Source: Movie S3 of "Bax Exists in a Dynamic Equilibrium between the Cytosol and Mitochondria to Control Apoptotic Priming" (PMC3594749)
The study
The authors use live spinning-disk confocal imaging, with photobleaching and photoactivation, to examine how the proapoptotic protein Bax is distributed between cytosol and mitochondria in living cells, and whether survival signals and other Bcl-2 family proteins affect this.

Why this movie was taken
It is a FLIP (fluorescence loss in photobleaching) test of direct-activator BH3 proteins. All panels show GFP-Bax (greyscale) in mouse embryonic fibroblasts. Left: Bax-/-Bak-/- cells with GFP-Bax. Middle: Bim-/-PUMA-/- cells with GFP-Bax. Right: Bax-/-Bak-/- cells with GFP-Bax plus mCherry-tBid (mCherry not shown). Two regions overlapping cytosol and nucleus are bleached with a 488 nm laser to remove mobile cytosolic GFP-Bax, so that the mitochondrial pool outside them can be followed; these regions are not drawn. The very bright first frame is probably pre-bleach, but this is not stated. Methods give one image every 30 s, over about 10 min. No clock or scale bar.

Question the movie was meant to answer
Does the behaviour of mitochondrial GFP-Bax after bleaching depend on the presence of direct-activator BH3 proteins?

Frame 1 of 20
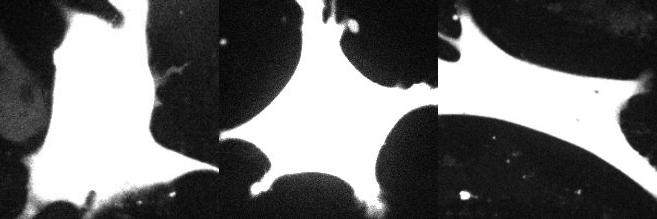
Each panel follows GFP-Bax in an adherent fibroblast. From other work, Bax in healthy cells is mostly a soluble cytosolic protein, with a smaller share on the mitochondrial outer membrane, held by its C-terminal tail. Molecules on the membrane can return to the cytosol, and Bcl-xL promotes that return (PMC5864878). Direct activators such as Bim, PUMA and tBid can instead drive Bax to insert, oligomerise and permeabilise the membrane. The left cell lacks endogenous Bax and Bak but retains its own Bim and PUMA, the middle cell lacks those two activators, and the right cell has added tBid. Bleaching the two regions should destroy the label on freely diffusing GFP-Bax. Mitochondrial Bax that exchanges with the cytosol should then fade too, while stably bound Bax should persist.

At this point the three cells hold abundant GFP-Bax filling body and processes, consistent with a large soluble pool before bleaching. The signal is saturated, so it hides any nuclear or mitochondrial pattern, and mitochondrial Bax cannot yet be judged or compared between genotypes. All three cells remain spread with extended processes and show no obvious shrinkage or blebbing, even the one carrying tBid, though shape alone cannot exclude early Bax activation. Dim neighbours probably express little GFP-Bax.

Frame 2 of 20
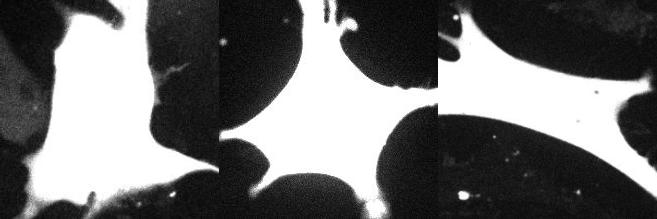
All three cells still hold all their labelled GFP-Bax, so no soluble pool has been lost yet in any genotype. The cell bodies stay saturated, and the unsaturated glow around them and the thin processes are as bright as before, so this frame very probably also precedes bleaching. The mitochondrial share therefore remains hidden, and the role of the direct activators is still untested.

What does change is the cell edge. In the tBid cell, the tip of one process shifts from a faint, diffuse fringe to a brighter, better-defined protrusion. In the Bim-/-PUMA-/- cell, one lower process thins as its swollen tip disappears, while the tip of the other fills. This is probably ordinary actin-driven ruffling and retraction, with cytosolic GFP-Bax filling the reshaped processes, although a small focus change could contribute. It suggests that the edges of both cells are still active. Two small dim spots in the tBid cell persist and probably mark vesicles or lipid droplets that exclude GFP-Bax.

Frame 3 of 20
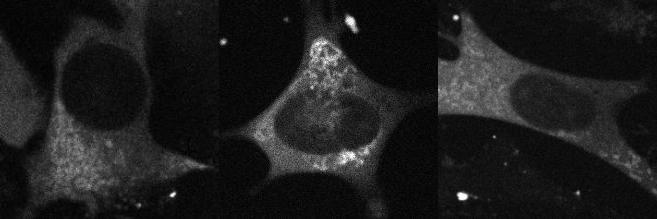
Bleaching has now removed most of the soluble GFP-Bax in all three cells. The loss reaches processes well away from the nucleus within one interval, as expected if most Bax diffuses freely through the cytosol into the bleached regions. It is not yet even: one flank of each cell is much darker, while the far arm of the left cell and the opposite side of the tBid cell keep more label, so soluble Bax has not finished mixing. A dim neighbour of the left cell keeps most of its signal, so the drop is specific to the targeted cells. Their nuclei are now darker than the cytoplasm, probably because nuclear GFP-Bax was bleached directly and is replaced only slowly through nuclear pores. The left nucleus is almost empty of signal.

With the soluble haze reduced, the Bim-/-PUMA-/- cell reveals a bright, tangled perinuclear network and clumps, most likely mitochondria carrying GFP-Bax. Bax can therefore sit there without Bim or PUMA, although endogenous Bid could still contribute. The left cell and the tBid cell show fainter, granular patterns over residual cytosol, and the tBid cell also has clearer bright patches in the process beyond its nucleus. No massive Bax clustering is obvious. These differences may reflect expression level, so whether each mitochondrial pool exchanges depends on how it fades from here.

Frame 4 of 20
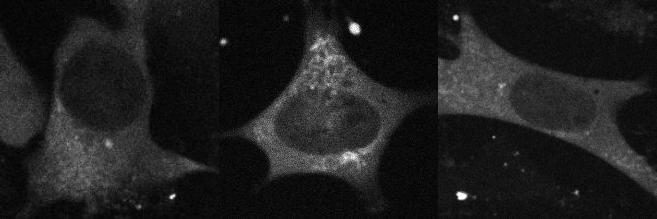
The residual soluble GFP-Bax is evening out in all three cells while the mitochondrial patterns lose contrast. In the Bim-/-PUMA-/- cell, the dim cytoplasm leading into one side arm brightens by about half, and the dark flank of the tBid cell fills as its brighter side falls. These areas were probably bleached directly and have been refilled by diffusion from elsewhere in the cell. Nuclei also stand out less from the cytoplasm, most clearly in the left cell, as expected if unbleached Bax re-enters through nuclear pores within about one interval.

The Bim-/-PUMA-/- cell's perinuclear network and the clump below its nucleus dim, and their contrast against the surrounding cytosol drops by roughly a fifth. This suggests that some mitochondrial Bax is leaving for the cytosol even without these two activators. The granular patterns in the left and tBid cells also soften, by about a third, so tBid has not visibly locked most Bax in place.

A hook-shaped spot appears beside the tBid cell's nucleus, and a spot below the left cell's nucleus brightens. Their arrival in one step suggests vesicles or Bax clusters moving into focus, so a small focus shift could also contribute to this step of fading. The tip of a lower process in the Bim-/-PUMA-/- cell begins to withdraw.

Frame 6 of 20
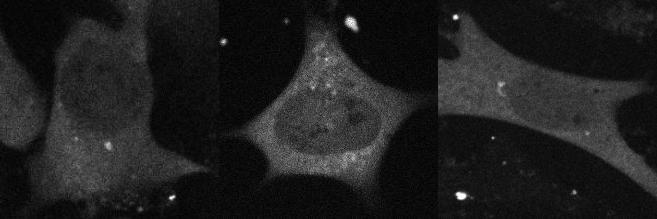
Mitochondrial GFP-Bax keeps leaving for the cytosol, and the exchange now looks similar in all three genotypes. In the Bim-/-PUMA-/- cell, the perinuclear network and the clump below the nucleus fade stepwise, so that about 1.5 minutes after they were exposed some 40% of their contrast remains and both are still visible. A focus shift is now a weaker explanation, because the nuclear edge stays distinct and the nucleoli become clearer, and general imaging bleaching would not selectively erase the network. The granular pattern also smooths out in the left cell and the tBid cell, to about the same fraction. So far, neither losing Bim and PUMA nor adding tBid visibly traps most Bax.

A few puncta persist in each cell, including the hook-shaped structure beside the tBid cell's nucleus. They may be slowly exchanging Bax or autofluorescent vesicles.

Nuclei keep filling as soluble Bax equilibrates through the pores. The tBid cell's nucleus reaches about three-quarters of the nearby cytosol and its boundary is faint; the left nucleus is only a little over half as bright as its surroundings. This refilling, with no further drop in whole-cell signal, argues that bleaching was a single early episode. The lower process of the Bim-/-PUMA-/- cell continues to draw in.

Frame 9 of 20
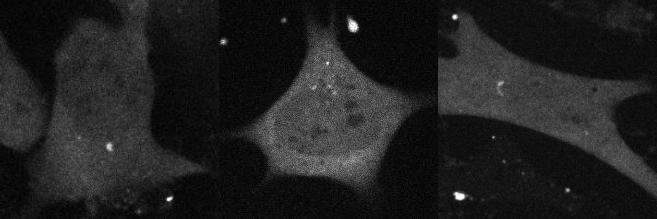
The mitochondrial pool has nearly finished exchanging, while the nuclei are still filling with soluble GFP-Bax. Over these three intervals, about 1.5 minutes, the Bim-/-PUMA-/- nucleus rises from about 70% to 85% of the nearby cytosol, until only a faint edge remains. Its nucleoli, which exclude Bax, stand out as the nucleoplasm fills. The tBid cell's nucleus, at over 90%, is barely distinguishable, while the left nucleus lags at about three-quarters. Filling over minutes fits passive passage of a roughly 48 kDa fusion protein through nuclear pores, near the 40-60 kDa often quoted as a soft limit (PMC9437005).

In the Bim-/-PUMA-/- cell, the last clump below the nucleus fades into the cytosol, mostly by the second interval. Fluorescent Bax probably leaves while bleached Bax takes its place; the near absence of remaining enrichment suggests a small steady-state mitochondrial share. Neither of the other cells retains a visible network, so tBid still has not trapped most Bax.

The main puncta stay close to their places but do not all behave alike: the left cell's brightest one brightens by about a third while a smaller one beside it dims, and the tBid cell's hook keeps its brightness. They show no trend that tracks the activators. Vesicles moving through focus or stable Bax clusters both remain possible.

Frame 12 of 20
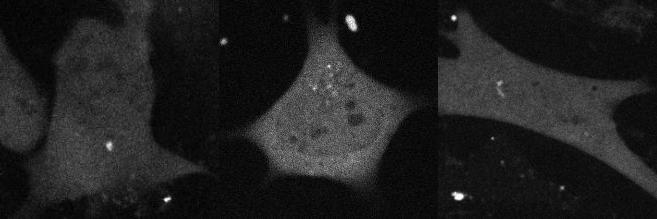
Soluble GFP-Bax is now nearly evenly mixed, and no mitochondrial network re-emerges in any genotype. The slowest exchange is nuclear. Over about 1.5 minutes the Bim-/-PUMA-/- nucleus reaches about nine-tenths of the nearby cytosol, as the brighter cytosol below it evens out and the nuclear edge fades to a trace, while nucleoli still exclude Bax. The tBid nucleus nearly matches its cytoplasm, and the left nucleus remains slightly dimmer than its surroundings.

If Bax were strongly enriched on mitochondria at equilibrium, unbleached molecules should keep the network visible. Its absence fits continuing exchange around a small mitochondrial share, whether Bim and PUMA are missing or tBid is added. These single cells cannot rule out modest differences in rate.

The Bim-/-PUMA-/- cell is slowly drawing itself in: its side arm thins and its outline shrinks by a few per cent. This is probably ordinary retraction or a response to the light, since it shows no blebbing. The main puncta persist, including the tBid cell's hook, which lengthens, but one small spot in the left cell fades. The tBid cell stays spread without blebbing, so it shows no overt sign of apoptosis here.

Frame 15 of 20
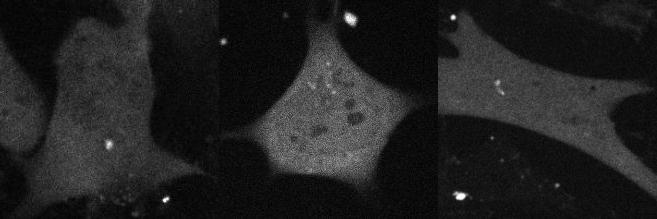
Soluble GFP-Bax stays close to steady state in all three cells over these 1.5 minutes. None shows an obvious further drop, and no mitochondrial network returns with or without the direct activators. In the Bim-/-PUMA-/- cell the nucleus now matches the nearby cytosol, while the nucleoli still exclude Bax. This continued absence of enrichment supports a small, exchanging mitochondrial share, but adds no new test of exchange rate because the network had already faded.

Cell shape and puncta are what still change. The Bim-/-PUMA-/- cell goes on drawing in its margins slightly, and the left cell starts to spread a thin sheet from its lower edge toward its neighbour while its opposite arm thins, as a migrating fibroblast would. The puncta above the Bim-/-PUMA-/- nucleus shift slightly against one another; the topmost dims and one lower down becomes more distinct. The tBid cell's hook resolves into a spot with a tail. Such small rearrangements probably reflect vesicles jostling near the nucleus or moving through focus, although Bax clusters on moving mitochondria cannot be excluded. The tBid cell still shows no blebbing or retraction.

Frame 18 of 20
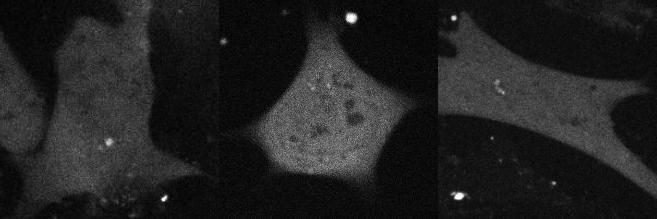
No mitochondrial network re-forms in any of the three genotypes over these 1.5 minutes, and soluble GFP-Bax holds close to its steady state. With or without Bim and PUMA, or with added tBid, most Bax therefore shows no visible net build-up on mitochondria. Exchange itself can no longer be read, because a pool that matches the cytosol looks the same whether or not it is turning over. The Bim-/-PUMA-/- nucleus is now very slightly brighter than the cytoplasm around it, while its nucleoli still exclude Bax. Because that cell is also still shrinking in outline, this probably reflects a thickening cell centre, or a thinner cytosolic layer around the nucleus, more than Bax accumulating in the nucleus.

The left cell keeps spreading its thin sheet toward its neighbour. Among the puncta, a faint spot appears beside the left cell's bright punctum and persists for two frames, the topmost punctum in the Bim-/-PUMA-/- cell is lost from view, and a gap opens in the tBid cell's hook. With no trend shared between genotypes, these are probably vesicles moving through focus, though small Bax clusters remain possible. The tBid cell stays spread without blebbing.

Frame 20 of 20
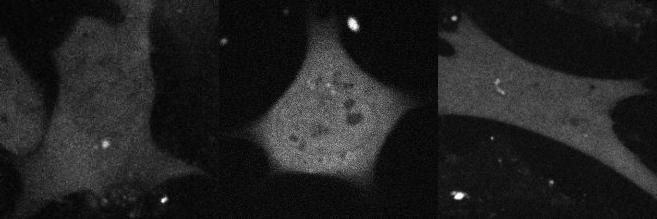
The three cells end with soluble GFP-Bax filling cytoplasm and nucleus almost evenly, and no mitochondrial network reappears over this last minute. The Bim-/-PUMA-/- nucleus is about a tenth brighter than the cytosol around it as that cell ends smaller in outline. Its retraction since bleaching, about 15% of its area, probably accounts for the gentle brightening of its centre. Small structures also rearrange: the left cell's punctum drifts slightly, a second spot becomes clearer beside the brightest one in the Bim-/-PUMA-/- cell, and the tBid cell's hook looks continuous again, probably one vesicle cluster or tubule turning through focus.

Across the movie, the early loss of mitochondrial signal is best explained by Bax returning to the cytosol, with no visible requirement for Bim or PUMA and no bulk trapping by tBid. The contrast of the mitochondrial pattern halves in about 0.8-1.3 minutes in all three cells. The evidence is strongest in the Bim-/-PUMA-/- cell, whose network was clearest. Endogenous Bid could still act there, the tBid level is not shown, and single cells cannot exclude modest rate differences. The tBid cell stays spread, without blebbing.

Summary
In these fibroblasts, Bax behaves as a large soluble pool feeding a smaller mitochondrial pool that can return to the cytosol. At 0–0.5 min, before bleaching, abundant GFP-Bax saturates all three cells. By 1 min, one episode of bleaching has removed most soluble GFP-Bax, even from distant processes, so much of it must diffuse freely; the remainder evens out over the next minute or so. This exposes a perinuclear network in the Bim-/-PUMA-/- cell, probably mitochondria, and fainter granular patterns in the other two cells. From 1.5 min the network and granules fade, halving in contrast in about 0.8–1.3 min in every cell, so labelled Bax is probably leaving the membrane as bleached Bax replaces it. The last clump, below the Bim-/-PUMA-/- nucleus, is nearly gone by 4 min. Nuclei refill over minutes, probably through nuclear pores: half-times are about 1 min in the left and tBid cells and longer in the Bim-/-PUMA-/- cell, whose nucleus matches the nearby cytosol by about 7 min. Until 9.5 min there are few puncta and no returning network. The Bim-/-PUMA-/- cell gradually draws in by about 15% of its area and its centre brightens; the left cell thins one arm and spreads elsewhere. The tBid cell stays spread, without visible blebbing.

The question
Partly. Mitochondrial GFP-Bax shows no visible dependence on the direct activators. Frame 3 shows the Bim-/-PUMA-/- network, and frames 4–9 show it fading, so neither protein is needed for Bax to sit on mitochondria or leave them. The pattern halves in about 1.1–1.3 min in that cell, 1.2 min in the left cell and 0.8–1.1 min in the tBid cell, so tBid causes no bulk trapping and no slowing. Retained label would be visible: in another movie of this study, a network in one unlabelled panel stays clear to the end. Frames 12–20 show no renewed enrichment, but no longer test exchange. The limits are one cell per condition, weak starting patterns in the left and tBid cells, undrawn bleach regions, unseen tBid and possible endogenous Bid. The movie argues against a large effect; modest rate differences remain possible.

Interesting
First, nuclear GFP-Bax refills over minutes, lagging the cytosol, and is excluded from probable nucleoli. Bax therefore seems to enter the nucleus as a mobile pool. I am fairly sure of the entry, but not of the route. The slower filling in the Bim-/-PUMA-/- cell may partly reflect its rounding. Nuclear FRAP against inert GFP fusions of similar size, with and without export inhibitors, would separate passive passage from transport.

Second, a few puncta outlast the mitochondrial network in all three cells, and some are not simply survivors of bleaching: the tBid cell's hook appears only at 1.5 min, and the left cell's main punctum brightens almost threefold by 4.5 min. They could be autofluorescent lysosomes moving into focus, or a small, stably clustered Bax pool that reloads slowly; I cannot tell which. Imaging untransfected cells, co-labelling mitochondria and lysosomes in stacks, and bleaching single puncta would distinguish these.

Third, the tBid cell stays spread for 9.5 min despite carrying both GFP-Bax and tBid, while the Bim-/-PUMA-/- cell is the one that retracts. In other work, mCherry-tagged tBid alone killed around 80% of transfected wild-type fibroblasts (PMC9613888). Anti-apoptotic Bcl-2 proteins may restrain tBid or Bax here, tBid may be scarce or weakly active, or the movie may be too short. Measuring mCherry-tBid and cytochrome c release in single cells, with and without a Bcl-xL inhibitor, would test this.

